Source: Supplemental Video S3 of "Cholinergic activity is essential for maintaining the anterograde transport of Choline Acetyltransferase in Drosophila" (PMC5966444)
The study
The authors ask how choline acetyltransferase (ChAT), a soluble enzyme, is moved along axons by the motor heterotrimeric Kinesin-2, using live imaging of lateral chordotonal (lch5) sensory neurons in dissected third-instar larvae with an intact nervous system.

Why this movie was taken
To follow the motor itself at four ages. KLP64D-GFP, the tagged Kinesin-2 alpha subunit, is expressed with chaGal4 in an otherwise wild-type background, without drug. Four panels, top to bottom: 76, 77, 78 and 79 h after egg laying. This is a FRAP assay: a 10.35 × 2.3 µm stretch of axon next to the cell body is imaged for 0.5 s, bleached for 1.0 s, then followed. The white boxes match this area in size, though the legend does not define them. Colour shows GFP intensity on a 0–100 scale (black/blue low, red/white high). 10 frames per second; printed clock 0.0 to 9.4 s; scale bar 10 µm.

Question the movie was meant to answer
How does KLP64D-GFP fluorescence behave in the bleached axon segment over time, and does this differ between the four ages?

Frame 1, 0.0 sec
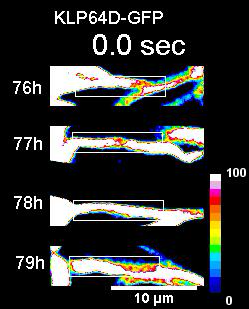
Each lch5 sensory neuron makes KLP64D-GFP in its cell body and supplies it to the axon, which is already filled with motor before the bleach. KLP64D is one of the two motor subunits of heterotrimeric Kinesin-2, alongside KLP68D and the accessory protein KAP. From other work, axonal microtubules point their plus ends away from the soma, so active Kinesin-2 steps outward, while inactive motor can fold up and diffuse through the cytoplasm. The study asks how this motor moves soluble ChAT toward the synapse.

At all four ages the soma and much of the boxed proximal axon sit at the top of the intensity scale, as expected of a plentiful, probably largely soluble pool. Because the signal saturates, motor levels cannot be ranked by age here. The weaker patches at 76, 77 and 79 h may be thinner or out-of-focus axon rather than local depletion. Other labelled processes join or run alongside, probably axons of neighbouring cholinergic neurons, since chaGal4 drives expression in them too.

Bleaching will destroy the GFP but should leave the motors in place, so any recovery will report unbleached motor entering from the soma or distal axon, by diffusion, transport or both.

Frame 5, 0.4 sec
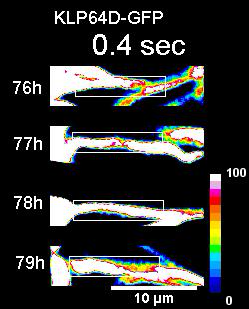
The motor pool holds steady at all four ages: KLP64D-GFP still fills the soma and the boxed axon, so this half-second is the unbleached baseline. Only small patches flicker from frame to frame, with no consistent direction, as expected of detection noise near the top of the scale. A steady level does not mean still motors. Molecules entering and leaving the segment probably balance, and in a uniformly filled axon that exchange cannot be seen until the bleach marks one population. Directed stepping would hardly show anyway, since at the roughly 0.5 µm/s reported for Kinesin-2 a motor would cover only about 0.2 µm here.

The weak spot midway along the 77 h axon and the dimmer strip at 79 h stay put, which favours fixed axon shape or focus over drifting motor clusters. Imaging causes no obvious fading, although saturation could hide a small loss.

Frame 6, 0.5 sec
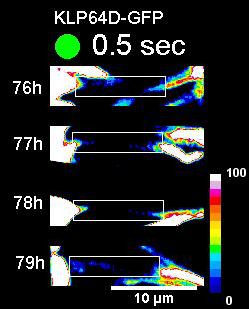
The bleach destroys the GFP on nearly all KLP64D in the boxed axon at all four ages, dropping it from the top of the scale to near zero, which confirms that the boxes mark the bleached segment. The motors themselves are presumably still there but now invisible. The soma and most of the axon beyond the box stay bright, leaving two reservoirs of visible motor, one at each end.

The edges are already graded: short wedges of signal reach into the segment from the soma and distal sides at 76, 77 and 78 h, and mainly from the distal side at 79 h. They could be motor diffusing in during the 1.0 s bleach, or weaker bleaching at the laser's edge; one frame cannot separate these. Faint patches inside the proximal 79 h and 76 h segments may likewise be incomplete bleaching or early entry.

The loss also reaches past the box: the processes passing just below it at 76 and 79 h lose well over half their signal, and the distal axon at 76 and 78 h and the near end of the upper branch at 77 h lose about a quarter. Stray light could do this, but so could a second of exchange, with bleached motor leaking out while visible motor enters and is bleached in turn.

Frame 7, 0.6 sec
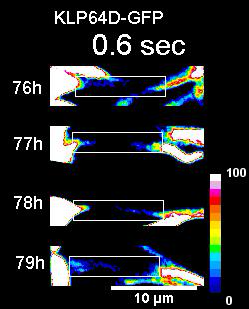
Unbleached KLP64D-GFP is now moving into the bleached axon from both ends at all four ages. Within one frame the distal wedge lengthens and brightens at 76 h, brightens at 77 h, and sends a faint strand inward at 78 h. On the soma side, signal spreads at 77 and 79 h and fills in at 76 h, but hardly advances at 78 h. This growth supports at least part of the earlier wedges being motor entry, although weaker bleaching at the edges may have contributed.

Diffusion is the likeliest cause. Kinesin-2 stepping at about 0.5 µm/s would cover only 0.05 µm in 0.1 s, whereas some faint margins shift by roughly a micrometre, and entry from the distal side runs against plus-end-directed stepping. These margins mark a detection threshold, so their advance is not a motor velocity. The middle of each segment remains largely dark, and one interval cannot rank the ages.

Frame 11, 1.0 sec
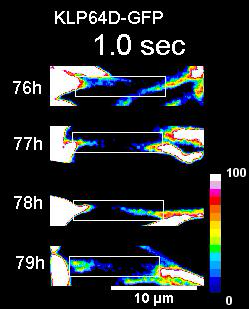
Unbleached KLP64D-GFP keeps entering from both ends, and the segment now gains motor mainly behind the first faint margins. The distal strand at 78 h strengthens steadily along most of its length, and the soma-side patch at 79 h brightens largely in place. The soma-side signal also builds at 76 h, and the 78 h soma wedge lengthens by a little under a micrometre. At 77 h both wedges grow overall, but their tips flicker too much to track.

The distal axon just outside the box keeps dimming at 76 h, while the upper branch at 77 h holds the level it fell to at the bleach. The 76 h loss fits exchange, with visible motor leaving as bleached motor mixes in, though some imaging loss is possible.

Gradual filling down a concentration gradient still points to diffusion; stepping at 0.5 µm/s would add only 0.2 µm here. A slower transported fraction could be hidden beneath it. The mid-segment remains sparse, and differences in axon shape and focus prevent ranking the ages.

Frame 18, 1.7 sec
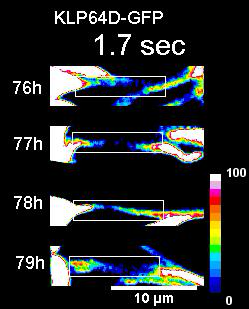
Unbleached KLP64D-GFP entering from the two ends now meets at 78 h, where a faint continuous strand closes the dark gap. The meeting point lies about 4 µm from the soma side, so the distal end has refilled more than half of this axon. The gap has stayed at that place since the bleach, narrowing from both sides rather than sliding outward. At 79 h the soma-side patch climbs strongly and sparse signal spreads past it. The soma-side motor also extends further inward at 76 h, though only specks span the remaining gaps at these two ages, while at 77 h both wedges brighten but the centre holds only flickering specks.

Motor stepping at 0.5 µm/s would advance about 0.35 µm in this interval, so filling deep inside the segment still points mainly to diffusion of soluble Kinesin-2. The 79 h patch peaks slightly inside the axon rather than at the soma, probably because the axon is thicker or better focused there.

The distal strand at 76 h continues out through the side of the box, so some of its gain may belong to a crossing process. Recovery remains partial at every age.

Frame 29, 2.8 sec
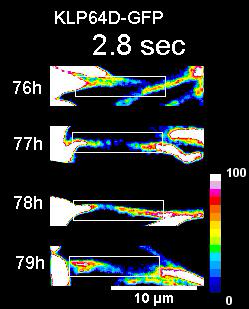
Unbleached KLP64D-GFP keeps refilling the segment at all four ages, and the middle is now catching up. At 76 h the soma-side motor brightens and thins into a faint strand that reaches the brighter distal process. That process itself gains by more than a quarter inside the box while holding steady just outside, so it too is being refilled. At 78 h the whole bridge strengthens, leaving a dip nearer the soma, possibly where the axon is thin. The 79 h soma-side patch reaches the top of the scale locally and spreads toward mid-segment, while its distal side gains less. At 77 h the soma-side wedge lengthens, but the centre still holds only flickering specks.

About 2.3 s after the bleach frame, stepping at 0.5 µm/s would have carried motors only a little over 1 µm. Refilling around 5 µm from either end at 78 h therefore favours diffusion. The pace fits roughly 0.5–2.5 µm²/s across the four axons, a loose estimate from this clipped display; kinesin-1 measured by FRAP in cultured neurites diffuses at about 4 µm²/s (PMC3786890). The uneven contributions of the two ends follow no steady trend with age.

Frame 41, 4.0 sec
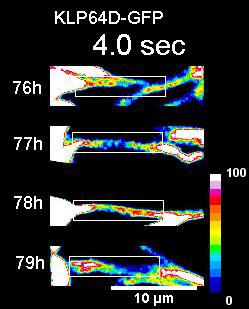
Unbleached KLP64D-GFP has now joined across the middle at 77 h, the age that lagged. The centre held only flickering specks until about 3.4 s, then signal built up mainly from the soma side into a faint, patchy link, unbroken from 3.7 s at the lowest level of the scale but not at brighter ones. The distal wedge fluctuated without much net gain. At 79 h the saturated core of the soma-side patch enlarges and dim signal now links it firmly to the distal side. At 76 h the soma-side motor gains along its length and its thin connection to the crossing process strengthens slightly, while that process gains little.

At 78 h the dip near the soma fills in, so it was at least partly unfinished refilling rather than just thin axon.

About 3.5 s after the bleach frame, stepping at 0.5 µm/s would cover under 2 µm, less than the roughly 5 µm to mid-segment. No bright cluster moves outward, and the weakest point at 78 h is still about 4 µm from the soma side, where a wave of stepping motor would have pushed it outward. The shallowing gradients fit diffusion, with 78 h the most evenly refilled.

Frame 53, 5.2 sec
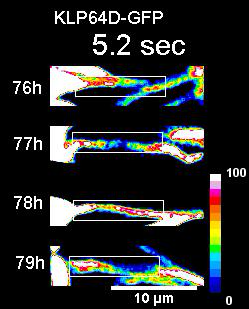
Unbleached KLP64D-GFP keeps accumulating, most clearly at 78 h, where much of the distal half and mid-segment climbs to near the top of the scale, while the stretch nearer the soma stays lower but is still filling. At 76 h the soma-side motor builds up along its length and reaches saturation in spots, whereas the crossing process gains only slightly. The 79 h soma-side core spreads toward mid-segment, and its dim middle brightens a little.

The 77 h link remains weak: a trace of motor spans the centre throughout, but the brighter path breaks and re-forms from frame to frame and is open now. Its average level still edges upward, so the flicker is counting noise on a slowly filling stretch. This spot lies near the weak patch seen before the bleach, so a thin or out-of-focus axon probably contributes. The upper branch beside the 77 h box has been fading since about 1.7 s; exchange with bleached motor, imaging loss or a slight shift of the tissue could each explain this.

At 4.7 s after the bleach frame, stepping at 0.5 µm/s would cover about 2.4 µm. With no cluster moving outward, diffusion remains the best explanation, although saturation now hides further gains at 78 h.

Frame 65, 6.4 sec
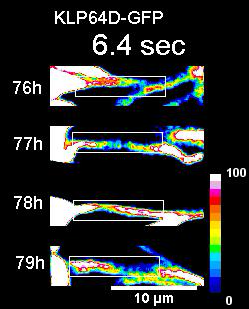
Unbleached KLP64D-GFP still enters the segments, but more slowly overall, as expected when diffusion flattens the concentration gradients that drive it. The remaining gains are mostly in the middles, the last place to fill from two ends. At 78 h the near-saturated core in the distal half and mid-segment becomes more continuous, while a narrow stretch nearer the soma remains lower and fills only slowly. A thinner or poorly focused axon may contribute there as well as delayed refilling.

At 77 h the centre gains about half again over its earlier level and is more often filled, though its brighter path still breaks up between frames; the soma-side flank rises slightly and the distal part makes no net gain. The 79 h soma-side core lengthens toward a middle that is still dim but brightening. The 76 h segment changes little beyond flicker.

Stepping at 0.5 µm/s could by now cover about 3 µm, so distance alone no longer excludes transport near the soma. Still, no cluster moves steadily outward, and filling from the distal end at 78 h continues to favour diffusion.

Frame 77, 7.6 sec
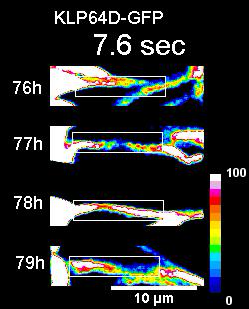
Recovery has slowed but has not stopped: over this 1.2 s visible KLP64D-GFP still rises beyond flicker at 76, 78 and 79 h, while 77 h holds roughly level. The clearest gain is at 78 h, where the near-saturated motor core becomes more continuous and the narrow dip nearer the soma brightens modestly. At 76 h the middle and the crossing process gain, and at 79 h the soma-side core extends further into a middle that remains dimmer. At 77 h the centre stays weak and keeps breaking up, while both flanks change little.

These weak stretches need not mean slower motor. Thin or out-of-focus axon, bleached motor not yet exchanged, or a fraction held on microtubules could each contribute, and saturation prevents measuring an immobile fraction. No motor cluster advances steadily outward, so diffusion remains the simplest account, without excluding a small transported fraction.

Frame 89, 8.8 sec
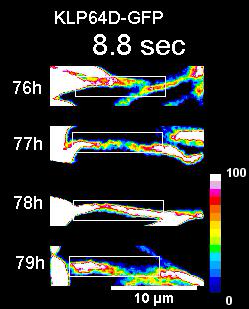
Visible KLP64D-GFP is approaching a plateau, with only slow gains left. The middle at 76 h still rises and its soma-side motor reaches saturation in slightly more spots; the 78 h axon remains near-saturated in its distal half, and its narrow dip keeps filling slowly. At 77 h the brighter path through the centre opens and closes repeatedly, then ends continuous; its average level creeps up only slightly. The 79 h core holds its level while its middle stays dim. Its distal third loses signal as the axon there slips slightly sideways toward the edge of the box, so that loss should not be read as motor leaving.

All four segments remain below their pre-bleach level in places. Bleached motor probably stays mixed into the axon, since the thin distal axon is a limited reservoir, and some motor may be held on microtubules. By now, stepping at 0.5 µm/s could cover about 4 µm, yet no motor cluster advances steadily outward and the weakest point at 78 h still lies about 4 µm from the soma side. Diffusion still explains most of the refilling. 78 h looks most complete, but one saturated axon per age cannot establish an age effect.

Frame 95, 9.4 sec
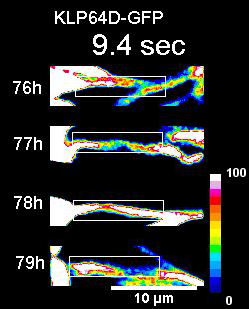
KLP64D-GFP is close to a plateau, though the middle of the 76 h and 78 h axons still creeps upward. The 77 h centre keeps flickering and ends continuous, with a slightly higher average that fits slow filling more than a lasting jump. At 78 h the narrow dip persists but continues to fill within an otherwise near-saturated core. The 79 h soma-side core lengthens and shortens, while signal in its distal third drops further as the axon there slips sideways, so recovery at that end can no longer be judged.

About 8.9 s after the bleach frame, entry of visible motor only slightly exceeds its exit. Across the movie, rapid entry from both ends, gradual filling of the middle and then slowing fit a largely soluble, diffusing Kinesin-2 pool at every age. Stepping at 0.5 µm/s could now cover about 4.5 µm, so a small transported fraction may be hidden, but no motor cluster advances steadily outward. Displayed signal ends at about three quarters of its starting level at 78 h, two thirds at 76 h and half at 77 and 79 h. Clipping makes these values too high, and with axon shape, movement and one axon per age, an age-dependent difference remains unproven.

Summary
Lateral chordotonal neurons make KLP64D-GFP in the soma, and it fills the axon. From other work, Kinesin-2 steps toward microtubule plus ends, away from the soma, whereas inactive motor folds up (PMC12527917) and can diffuse. Before the bleach (0.0–0.4 s), the motor pool is steady and largely saturated at all four ages. At 0.5 s nearly all GFP in the boxed axon is dark; the motors themselves presumably remain. Unbleached motor then enters from both ends within 0.1 s. It bridges the segment at 78 h by 1.7 s, about 4 µm from the soma side, while the centre at 77 h stays sparse until about 3.4 s and is only weakly joined afterwards. Gains shrink from about 6.4 s, though the middles still creep upward at 76 and 78 h near the end. Early entry that outpaces stepping at about 0.5 µm/s, filling from the distal side, smooth gradients, a 78 h gap that fills in place rather than moving outward, and the absence of outward-moving clusters all fit a largely soluble, diffusing pool. A small transported fraction could be hidden beneath it.

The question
The movie answers partly. KLP64D-GFP recovers rapidly and substantially at every age: compare 0.0 s (filled), 0.6 s (mostly dark, early entry at both ends), 2.8 s (mid-segment filling) and 6.4–9.4 s (slowing toward a plateau). The pattern favours diffusion over bulk directed transport. At 9.4 s the displayed signal in the box is about 77% of its starting level at 78 h, 65% at 76 h, 53% at 77 h and 51% at 79 h, where the distal axon slips sideways late on. Clipping of the starting signal makes these values too high. This is not a steady trend with age. With one axon per age, saturation, crossing processes and different shapes or focus, the movie neither establishes nor excludes an age effect. Unsaturated recovery curves from many axons are needed.

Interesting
1. Motor enters from the distal axon, against plus-end-directed stepping (0.6–2.8 s). A mobile distal pool could let Kinesin-2 return without retrograde transport, as proposed for kinesin-1 in neurites (PMC3786890) and seen for kinesin-II in algal flagella (PMC5662288). Entry is clear, especially at 78 h; its role here is a guess. Test by repeating FRAP with ATP depleted or with a motor-dead KLP64D.

2. Refilling is uneven: the 77 h centre and a narrow stretch at 78 h lag, while the 79 h signal peaks inside the axon rather than beside the soma. Constrictions, organelles or microtubule binding could slow or hold motor, but thickness and focus could also explain this. Confidence is low. Test with a free cytosolic fluorophore in the same axon, membrane labelling and 3D imaging.

3. Regions beside the box lose signal already at the bleach (0.5 s) at all four ages. The 76 h distal axon dims further until about 1.7 s, and the 77 h upper branch holds at first, then fades from about 1.7 s to the end. Exchange with bleached motor would imply a small local reservoir, limiting recovery. Confidence is moderate for the dimming and low for its cause, since stray bleaching, imaging loss and slight tissue shift are possible. Test with fixed-tissue bleach controls and photoactivated KLP64D.

